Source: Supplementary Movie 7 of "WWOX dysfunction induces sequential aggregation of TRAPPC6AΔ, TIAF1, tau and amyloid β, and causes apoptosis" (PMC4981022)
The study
The authors use cultured mammalian cells, mouse tissue and human brain samples to study TPC6AΔ, a form of the vesicle-trafficking protein TRAPPC6A that lacks 14 amino acids near its N terminus. They test how the growth factor TGF-β1 and the protein WWOX affect where it is and how it behaves.

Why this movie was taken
It follows TPC6AΔ in living cells without added WWOX; other movies in the set include WWOX. COS7 cells (monkey kidney fibroblasts) transiently overexpress TPC6AΔ tagged with the fluorescent protein EYFP (shown green) and are exposed to TGF-β1 (5 ng/ml). Green brightness shows where the tagged protein is. Single panel, time-lapse fluorescence microscopy, 21 frames. No clock is visible in the two frames seen and the frame interval is not stated; the text describes events on a scale of hours. Scale bar 20 µm. The file was matched by its movie number and the text; movie numbering in the paper is partly inconsistent.

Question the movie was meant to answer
Does the distribution of EYFP-TPC6AΔ within the cells change during exposure to TGF-β1, and if so, where and when?

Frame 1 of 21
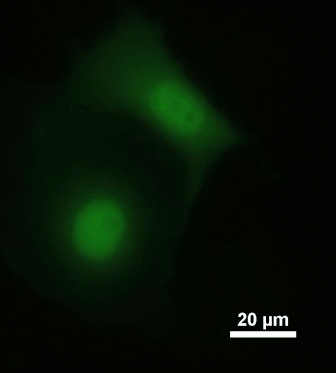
Two COS7 fibroblasts hold most of their EYFP-TPC6AΔ in the nucleus, an unexpected place for a vesicle-trafficking protein. TRAPPC6A normally belongs to TRAPP complexes, which help tether vesicles and activate Rab GTPases on the ER-to-Golgi route, so a working pool would be expected in the cytoplasm and on Golgi-associated membranes. TGF-β1 binds surface receptors and, in many cells, sends Smad proteins into the nucleus within an hour. The experiment asks whether this signal also relocates TPC6AΔ or makes it cluster when no extra WWOX is supplied.

The two cells start from different balances. The lower, widely spread cell has an intensely labelled oval nucleus and only faint cytoplasm, whereas its elongated neighbour carries appreciable protein through its cell body as well. Small dim areas inside the nuclei are probably nucleoli that exclude the fusion. Neither cell shows distinct puncta, a Golgi-like patch or a labelled cell border, so the protein looks mostly diffuse. At roughly 45 kDa, the fusion may pass nuclear pores by diffusion; nuclear binding or active import could then concentrate it, although the thicker nuclear region exaggerates the contrast in widefield. Overexpression may also exceed the available TRAPP partners. How long TGF-β1 has already acted is not shown.

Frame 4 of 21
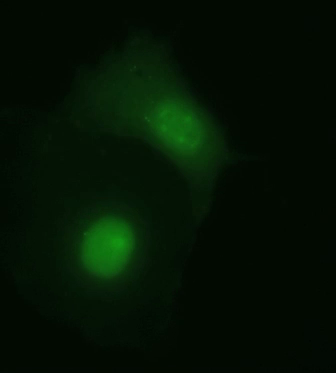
Some TPC6AΔ now appears concentrated in small clusters, while most stays diffuse and nuclear. In the elongated cell, the nucleus shows several bright foci, many near its rim, around darker areas that still fit nucleoli. A few fine puncta lie in the cytoplasm beside this nucleus and farther out near a small dark vacuole, and one dot sits at the edge of the neighbour's nucleus. The nuclear foci could be self-association or binding to a nuclear structure; the cytoplasmic dots could be vesicles or small aggregates. Refocusing between these views may have exposed clusters already present, so a TGF-β1 response is not yet established.

In the spread cell, the nucleolus-like site reverses: at the start it is about a tenth dimmer than the surrounding nucleoplasm, and now it is about a quarter brighter. TPC6AΔ has probably begun to gather in or on a nucleolus, although a nuclear fold seen at another focus is not excluded. Entry there would fit other work by this group, which reports that TGF-β1 makes TPC6AΔ aggregate in the nucleolus (PMC4414138). The elongated cell has also drawn in its pointed end slightly, leaving a thin process, probably routine fibroblast remodelling.

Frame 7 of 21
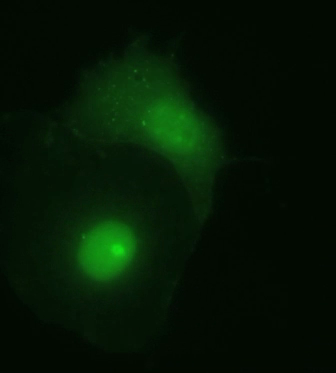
TPC6AΔ is now condensing into distinct bodies in both cells, but in different compartments. In the spread cell, the faint nuclear patch brightens steadily into one compact body, gaining on the surrounding nucleoplasm, which also brightens. This makes a passing nuclear fold less likely and favours local accumulation: probably binding within a nucleolus, or self-association once the protein is abundant enough. A nucleolar marker would be needed to tell these apart.

In the elongated cell, cytoplasmic puncta go from a few to dozens, scattered between the nucleus and the broad end, with the brightest beside the nucleus. They could be TRAPP-associated vesicles, endosomes or small aggregates. The nuclear foci blur as the puncta appear, so a focus shift may contribute, and export from the nucleus is not shown.

Diffuse signal also rises in both cells, so continued synthesis from the transfected gene could drive the clustering without TGF-β1. Only an untreated control would separate the two.

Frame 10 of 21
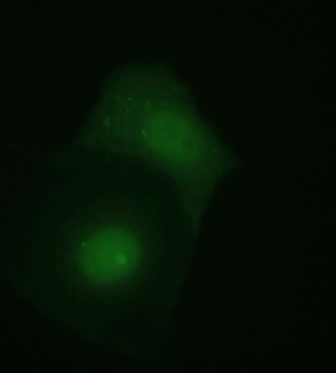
The elongated cell is pulling in its broad end, and its TPC6AΔ puncta are carried closer to the nucleus with it. It changes little at first, then the spiky margin retracts quickly, leaving faint strands that resemble retraction fibres, and ends as a smoother, narrower front. Actomyosin contraction with loss of adhesions probably drives this. TGF-β1 activates RhoA in some cells, but light or overexpression stress could do the same. The puncta therefore need not be actively transported. They survive the retraction: at the end they are dimmer along with the whole cell, but dozens can still be made out against its cytoplasm.

The bright pair beside this nucleus persists, as does the dot at the neighbour's nuclear edge, which favours stable assemblies over fast-moving carriers. The elongated cell's nuclear foci fade, leaving a dark, nucleolus-like area. In the spread cell, the nuclear body first gains further, to about 1.6 times the nucleoplasm, then eases to about 1.4 times while tightening from roughly 3.7 to 2.8 µm across and becoming uneven inside. TPC6AΔ may be condensing within the nucleolus or starting to leave it.

Both cells brighten and then dim together, so the overall fall is probably an imaging effect, and rising synthesis becomes a weaker explanation for the clustering.

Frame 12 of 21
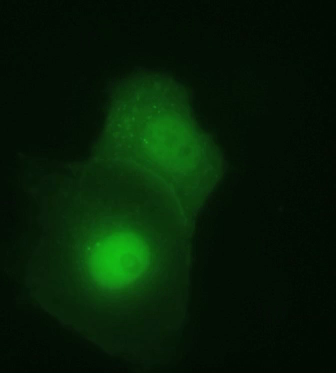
TPC6AΔ is no longer concentrated in the spread cell's nucleolus-like compartment: the site that was still about a quarter brighter than the nucleoplasm one step ago is now about a sixth dimmer, a round dark area with a faint core. The body had already been losing contrast and has now flipped. The surrounding nucleoplasm gains about a third relative to the neighbour's nucleus, yet the site itself falls slightly, so protein has probably left the nucleolus rather than merely been outshone. Other work by this group describes TGF-β1-induced nucleolar entry followed by exit toward mitochondria (PMC4650446); no destination is visible here. Some refocusing may add to the abruptness, but the body stayed bright through several earlier shifts in focus and brightness.

This cell's cytoplasm gains on the neighbour by about as much as its nucleus does. The whole cell therefore looks brighter, probably thicker as it contracts, rather than selectively enriched in the nucleus.

Dozens of puncta remain in the elongated cell and the bright pair persists; the dot at the neighbour's nuclear edge is now a clear pair.

Both cells contract: the elongated cell blunts its pointed end, and the spread cell draws in its outer side as its nucleus shifts away from it. A labelled line now marks their contact distinctly, perhaps membrane-associated TPC6AΔ, or simply overlapping or ruffled margins.

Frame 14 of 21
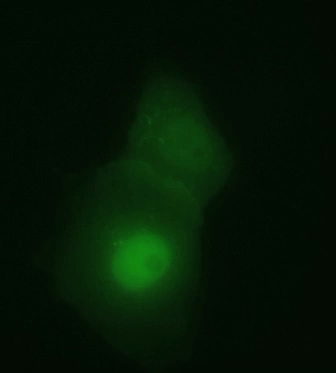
Both cells keep contracting, and the spread cell now does most of it. It pulls in its spiky outer corner quickly, leaving a thin strand like a retraction fibre, then continues more slowly. The elongated cell narrows, crowding its TPC6AΔ puncta beside the nucleus, so cell shape can explain much of their gathering. They dim with the rest of the cell at the end, but the brightest clusters remain, so dissolution is not shown. The pairs of dots beside both nuclei persist.

The contact line briefly widens into a scalloped band, then becomes wavy. This favours a ruffling margin or overlapping lamellae over stable recruitment to a junction.

In the spread cell, the nucleolus-like compartment stays about a fifth dimmer than the nucleoplasm through both the bright and the dim view, so TPC6AΔ exclusion is lasting rather than a single-frame flicker. This cell's nucleus reaches about twice its neighbour's brightness, but its cytoplasm gains on the neighbour even more. Concentration of the whole cell as it thickens therefore fits better than nuclear enrichment. The shared halving of brightness in the last step is probably imaging-related, so a TGF-β1-driven relocation remains unproven.

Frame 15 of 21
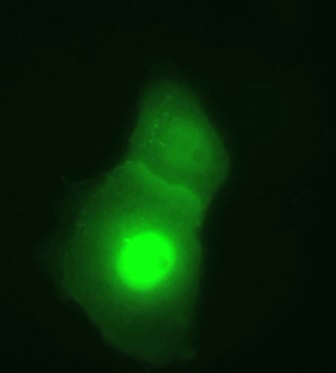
The spread cell keeps contracting toward its neighbour. Its outer margin draws in to a concave edge, leaving a thin strand behind, and its nucleus shifts slightly the same way. The nuclear-edge dots and the nucleolus-like compartment move with the nucleus, so the dots are probably tethered near it, perhaps in the centrosomal region, rather than travelling independently.

At the contact, TPC6AΔ signal forms a broad band, sharp toward the neighbour but fading gradually into the spread cell. This fits a thickened or overlapping lamella, where cytoplasm is piled up or the two cells' signals add, better than recruitment to a junction.

The elongated cell narrows slightly, and its puncta stay in the same region beside the nucleus, only easier to see in the brighter view. Both cells roughly double in brightness in one step, too broadly for TGF-β1-driven relocation, and the spread cell's nucleus now saturates, so its nuclear enrichment cannot be judged here.

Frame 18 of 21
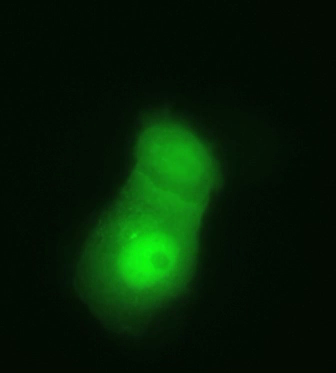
The two fibroblasts are now rounding up together, which probably thickens their cell bodies and makes diffuse TPC6AΔ look more concentrated. The elongated cell shortens into a dome first, leaving a faint frayed fringe, and its nuclear region brightens while the neighbour's nucleus does not, as expected if it is thickening faster. The spread cell then loses its broad side abruptly in the last step, and the two nuclei draw about 7 µm closer. Sustained actomyosin tension and weakening adhesion would do this, and stress or early death is possible, but the nuclei remain whole and no blebbing appears.

In the spread cell, cytoplasm facing the neighbour rises from about 40% to 55% of the nuclear level, including between views in which the nucleus is not saturated. Thickening cytoplasm explains this most simply, though nuclear exit could contribute. Its nucleolus-like compartment stays sharply dark, supporting exclusion, and its dots remain near the nucleus, now closer together and among fine puncta, consistent with a perinuclear vesicle or aggregate pool. The elongated cell's puncta fade, probably because rounding lifts them out of focus, as its own nucleolus-like area fades too.

The contact band loses contrast as surrounding cytoplasm brightens, further weakening junctional recruitment.

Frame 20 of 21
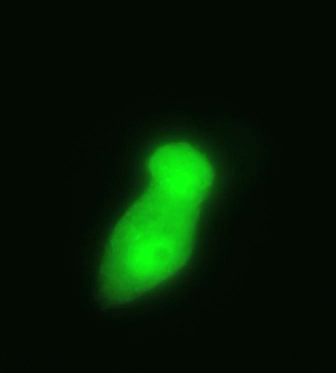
Both fibroblasts round up further, and their TPC6AΔ is packed into thicker, smaller cell bodies, so its signal becomes more even between nucleus and cytoplasm. The elongated cell first keeps a spiky fringe, probably retraction fibres, then loses it in one step and becomes a smooth cap, with a notch forming beside the contact. The spread cell narrows more steadily into a teardrop. Sustained contraction with failing adhesion still fits; stress is plausible, but no blebs or nuclear fragments appear.

In the spread cell, the nucleus first dims slightly while the cytoplasm holds or gains signal, which a uniform brightness change cannot explain. Some TPC6AΔ may be leaving the nucleus, but cytoplasmic thickening and refocusing could do the same, and the nucleus later nears saturation. Its nucleolus-like compartment fades, probably because cytoplasmic glow fills it in, and the adjacent dots persist faintly.

The contact line disappears, as expected for a transient overlap rather than a stable TPC6AΔ-rich junction.

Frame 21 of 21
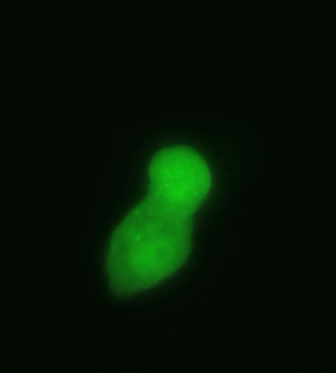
Rounding has not dispersed the TPC6AΔ clusters. Puncta are visible again in the now dome-shaped, formerly elongated cell, a few fine ones lie near the contact, and the dots beside the spread cell's nucleus stand out clearly against a dimmer background. This supports defocus and glare from thick cytoplasm, not dissolution, as the reason they had faded. Their persistence near the nucleus through such large shape changes fits stable aggregates or a tethered perinuclear vesicle pool; a Golgi or centrosome marker could tell which.

Both cells still contract slightly. The dome becomes smoother and the spread cell's pointed tail shortens and blunts, while no blebs or nuclear fragments appear.

Diffuse signal drops in both cells in one step, too uniformly for relocation. The spread cell's nucleus is only modestly brighter than its cytoplasm, and its nucleolus-like area is barely discernible. Compared with the start, TPC6AΔ is less nuclear-dominated and more punctate, but thickening and focus contribute, and without an untreated control TGF-β1 cannot be credited.

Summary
TRAPPC6A normally belongs to TRAPP complexes that help tether vesicles and activate Rab GTPases, but here two COS7 fibroblasts begin with diffuse, mainly nuclear EYFP-TPC6AΔ (frame 1). No clock is available, so times are frame numbers; companion Movies 8 and 9 carry clocks with 10- and 30-minute steps, so hours are plausible. By frame 4 some protein appears in small clusters, and by frame 7 dozens of cytoplasmic puncta dot the elongated cell while a bright body stands out in the spread cell's nucleus at a nucleolus-like site. That body peaks at frame 8 at about 1.6 times the nucleoplasm, tightens and fades, and from frame 12 the same site excludes the protein.

From about frame 9 the elongated cell retracts, joined by frame 12 by its neighbour, and by frames 18–21 both round up, probably through actomyosin contraction and loss of adhesion. Their nuclei draw together from about 43 to 25 µm apart. Puncta gather near the nuclei, largely carried by the shrinking cells. TPC6AΔ ends more evenly spread between nucleus and cytoplasm, with puncta still visible. Neither cell blebs or fragments, though stress is possible. Shared brightness jumps are probably imaging effects.

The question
Yes for distribution, no for cause. TPC6AΔ goes from diffuse and nuclear (frame 1), to cytoplasmic puncta and a nucleolus-like body (frames 4–11), to exclusion from that site (from frame 12), to puncta with a weaker nuclear excess (frame 21). In the spread cell, cytoplasm facing the neighbour rises gradually from about a fifth of the nuclear level (frame 8) to just over half (frame 18) and nearly 90% (frame 21). This follows contraction, and thicker cytoplasm could explain much of it, so nuclear export is not shown. From frame 12 the spread cell brightens against its neighbour in nucleus and cytoplasm alike, which is not nuclear enrichment. The contact line (frames 12–18) fits overlapping margins better than junctional recruitment. In other work, TGF-β1 drives TPC6AΔ into nucleoli (PMC4414138) and then out toward mitochondria (PMC4650446); the nucleolus-like sequence fits this, but no mitochondrial destination is visible. Without an untreated control or clock, and with only two cells, neither a TGF-β1 effect nor its timing is established.

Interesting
The nucleolus-like site is TPC6AΔ-dim at first, bright through frames 3–11, then dark from frame 12 on. Two sustained phases with a gradual rise and fall favour real entry and exit over a chance focus change. Confidence is moderate, because only one cell shows it clearly and there is one focal plane per frame. Confocal z-stacks with fibrillarin or nucleophosmin, plus a mitochondrial marker, would test it.

Dots beside the spread cell's nucleus move with it and survive rounding (frames 4–21). They may be a centrosome- or Golgi-tethered vesicle pool, or stable aggregates. Persistence is fairly certain; identity is not. In COS7 cells, EYFP alone did not aggregate, whereas EYFP-TPC6AΔ formed cytosolic puncta when WWOX was knocked down (PMC4414138), so the TPC6AΔ part probably matters. Pericentrin and GM130 markers, nocodazole, and photobleaching recovery would distinguish these.

Both cells contract and round while staying attached (frames 9–21), perhaps through TGF-β1–RhoA signalling, TPC6AΔ toxicity or light stress. The contraction is clear; its cause is unknown. EYFP-only and untreated controls, lower illumination, a ROCK inhibitor and a caspase reporter would test these. Preventing rounding would also show whether nuclear TPC6AΔ dominance still falls.

